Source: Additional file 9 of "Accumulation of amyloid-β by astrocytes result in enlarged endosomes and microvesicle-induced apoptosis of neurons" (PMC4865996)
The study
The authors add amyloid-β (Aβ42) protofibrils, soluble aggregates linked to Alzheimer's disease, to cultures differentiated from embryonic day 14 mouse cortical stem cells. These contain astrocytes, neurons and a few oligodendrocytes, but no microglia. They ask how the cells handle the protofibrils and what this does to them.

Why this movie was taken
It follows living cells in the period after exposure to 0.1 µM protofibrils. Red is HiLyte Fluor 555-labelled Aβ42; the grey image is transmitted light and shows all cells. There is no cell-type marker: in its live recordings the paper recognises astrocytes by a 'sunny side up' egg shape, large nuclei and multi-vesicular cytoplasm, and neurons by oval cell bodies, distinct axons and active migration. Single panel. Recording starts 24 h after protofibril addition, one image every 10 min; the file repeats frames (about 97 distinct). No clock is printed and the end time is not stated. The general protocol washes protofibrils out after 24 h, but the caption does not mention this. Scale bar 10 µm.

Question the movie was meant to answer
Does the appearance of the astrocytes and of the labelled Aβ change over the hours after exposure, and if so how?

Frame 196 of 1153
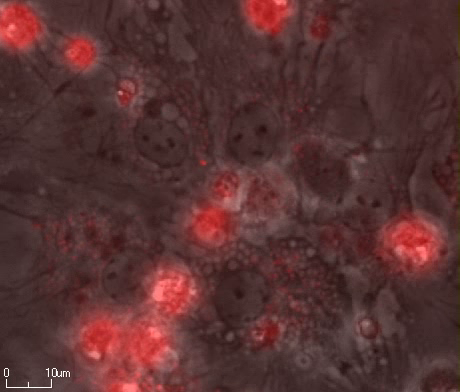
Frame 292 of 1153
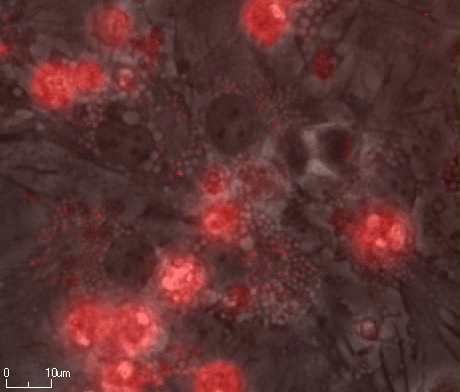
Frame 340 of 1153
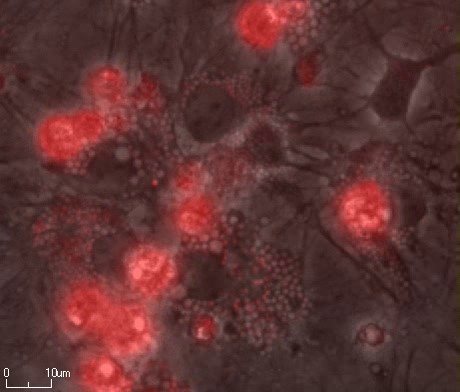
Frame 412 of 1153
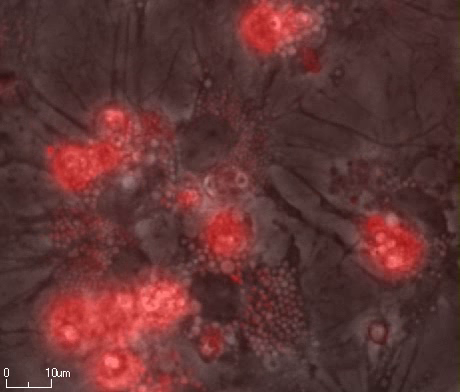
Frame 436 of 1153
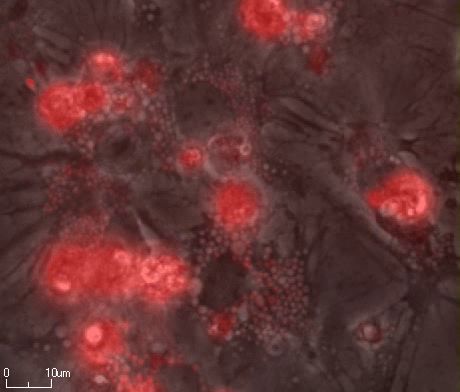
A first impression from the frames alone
Two Aβ stores seem to merge lastingly, each keeping a refractile inclusion, while an equally close neighbour never joins. In the frames, two separate clumps (196-261), each with one bright refractile spot, close up by 292-340 and become one smooth elongated mass (412-436). A ring-shaped body and a bright spot sit near its opposite ends, about 13 µm apart, and the mass later turns as one unit (772-820). The two inclusions look like the markers of the two original clumps, an origin the notes did not trace. The coarse granular clump touches and leaves the same mass repeatedly and keeps its texture throughout. Inference: store fusion is selective, perhaps allowed within one cell or between compartments of the same maturation state and blocked across a plasma membrane. Endosomes and lysosomes are known to fuse, but not usually as bodies about 10 µm across. Overlap of two bodies carried side by side by one cell remains possible.

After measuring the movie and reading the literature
Neighbouring amyloid clumps look merged through overlapping glare
Two amyloid-filled bodies in cultured brain cells stay side by side and look like one mass, but the red image is too bright and blurred to show whether they fused, and another coarse grainy body shows the same lasting "merger" that the first reading thought was refused.

No test available here can show fusion: there is no membrane label, no stack and no unclipped red signal. The search for a dividing line was not calibrated and is not used as evidence. The claim kept is narrower: a joined red outline is not evidence of fusion in these movies. Of 8 joined outlines followed, picked by eye, 5 came apart; 3, including the reported pair, did not.

The reported pair and its lasting association are real. Each body has a bright refractile inclusion, followed from frame 203 to 1043 with one uncertain step near frame 419. They travel and turn together. But the bodies do not steadily approach as the mass forms: they are about 11 µm apart at the start and 10.7 µm when the outline is one. Their inclusions stay about 14 µm apart, with scatter, until around frame 760.

Brightness is what changes. The red signal starts within range and later hits a ceiling. Each body has a wide glow. Two copies of the granular neighbour's own profile, set 10-10.7 µm apart under the same ceiling, match the size and elongation at frame 491. That neighbour is also a control: near the mass its gap fills in 11 of 12 images, and dims only slightly in the other, yet it later moves off. In the other red movie, 3 of 3 contacts part. The paper's own panels show red bodies run together at 16 h and resolved at 24 h.

The exclusion is not a rule. One of the two granular bodies followed joins an inclusion-bearing body between frames 491 and 515 and stays.

Several measurements go the other way. Between frames 731 and 803 the mass is rounder than the model. At frame 491 it lacks the waist the model gives. The inclusions draw closer late. The model also overpredicts the early gap, so it shows halos could suffice, not that they alone act. Compaction, tilt or slow fusion remain possible.

The likely biology is familiar, though untested here: astrocytes gather corpses, and the paper places amyloid on dead-cell nuclei in shared 'garbage dumps'. It also suggests inclusion fusion from counts, without live evidence in the passages read.

By eye, files 6 and 9 may be exchanged, making this the loading period; that would explain the brightening.

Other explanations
1. True fusion of A and B, about 20%. For: no parting in the rest of the recording, joint rotation, late rounding, absence of a waist. Against: no steady approach of centres and no mixing or approach of inclusions up to about frame 760, and the gap can be filled by halos. Slow fusion of gel-like contents is not excluded.
2. Two bodies tilted or stacked in depth, about 12%. For: late fall in inclusion spacing and rounding; the smooth MOESM6 join was partly out of focus and parted. Against: must be stable over many images. No stack to test it.
3. Selective fusion allowed between smooth bodies and barred to granular ones, about 3%. Against: 1 of 2 granular bodies followed joins as lastingly as A-B. For: C never stays joined. Plasma membranes between the bodies cannot be seen, so the proposed cause is untested.

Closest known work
Nearest: PMC4865996 (source, opened at passages): same cultures; clustered stores near dead nuclei and 'degraded or fused' inferred from counts. Different: it does not follow two red stores live in the passages read. Left as new: only that A-B and D-E keep one outline over many images, which does not establish fusion.
PMC3312890 (opened at passages): E14 mouse cortical cultures; astrocytes gather corpses towards the cell body and one astrocyte can hold several in vacuoles. Same: clustering of whole bodies. Different: no Aβ, no phagosome merger in passages read.
PMC8173980 (opened at passages): astrocyte-microglia live imaging of aggregate secretion and clearance; no store-to-store merger in passages read.
PMC9809017 (opened at passages): human astrocytes storing Aβ; no merger in passages read.
PMC8769646 (abstract opening only): autophagosomes fuse to corpse phagosomes in C. elegans; different partner and scale.

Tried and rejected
Dividing line in transmitted light on straightened a-b views: none persistent, but no known separate pair was run, so not used. Automatic threshold split to find A and B centres failed once halos joined; centres were digitised by hand from contours. Small changes every 12 frames look like encoding changes and were not counted as images. Conversion to hours rejected: clock and file identity uncertain. Outline area as a fusion test rejected: C alone goes from 67 to as much as 99 µm2. Literature searches for live fusion of whole-body phagosomes in astrocytes gave no direct match; this is not proof of absence. A full census of contacts and registration of Fig. 6a to MOESM6 were not done; the call limit was reached.

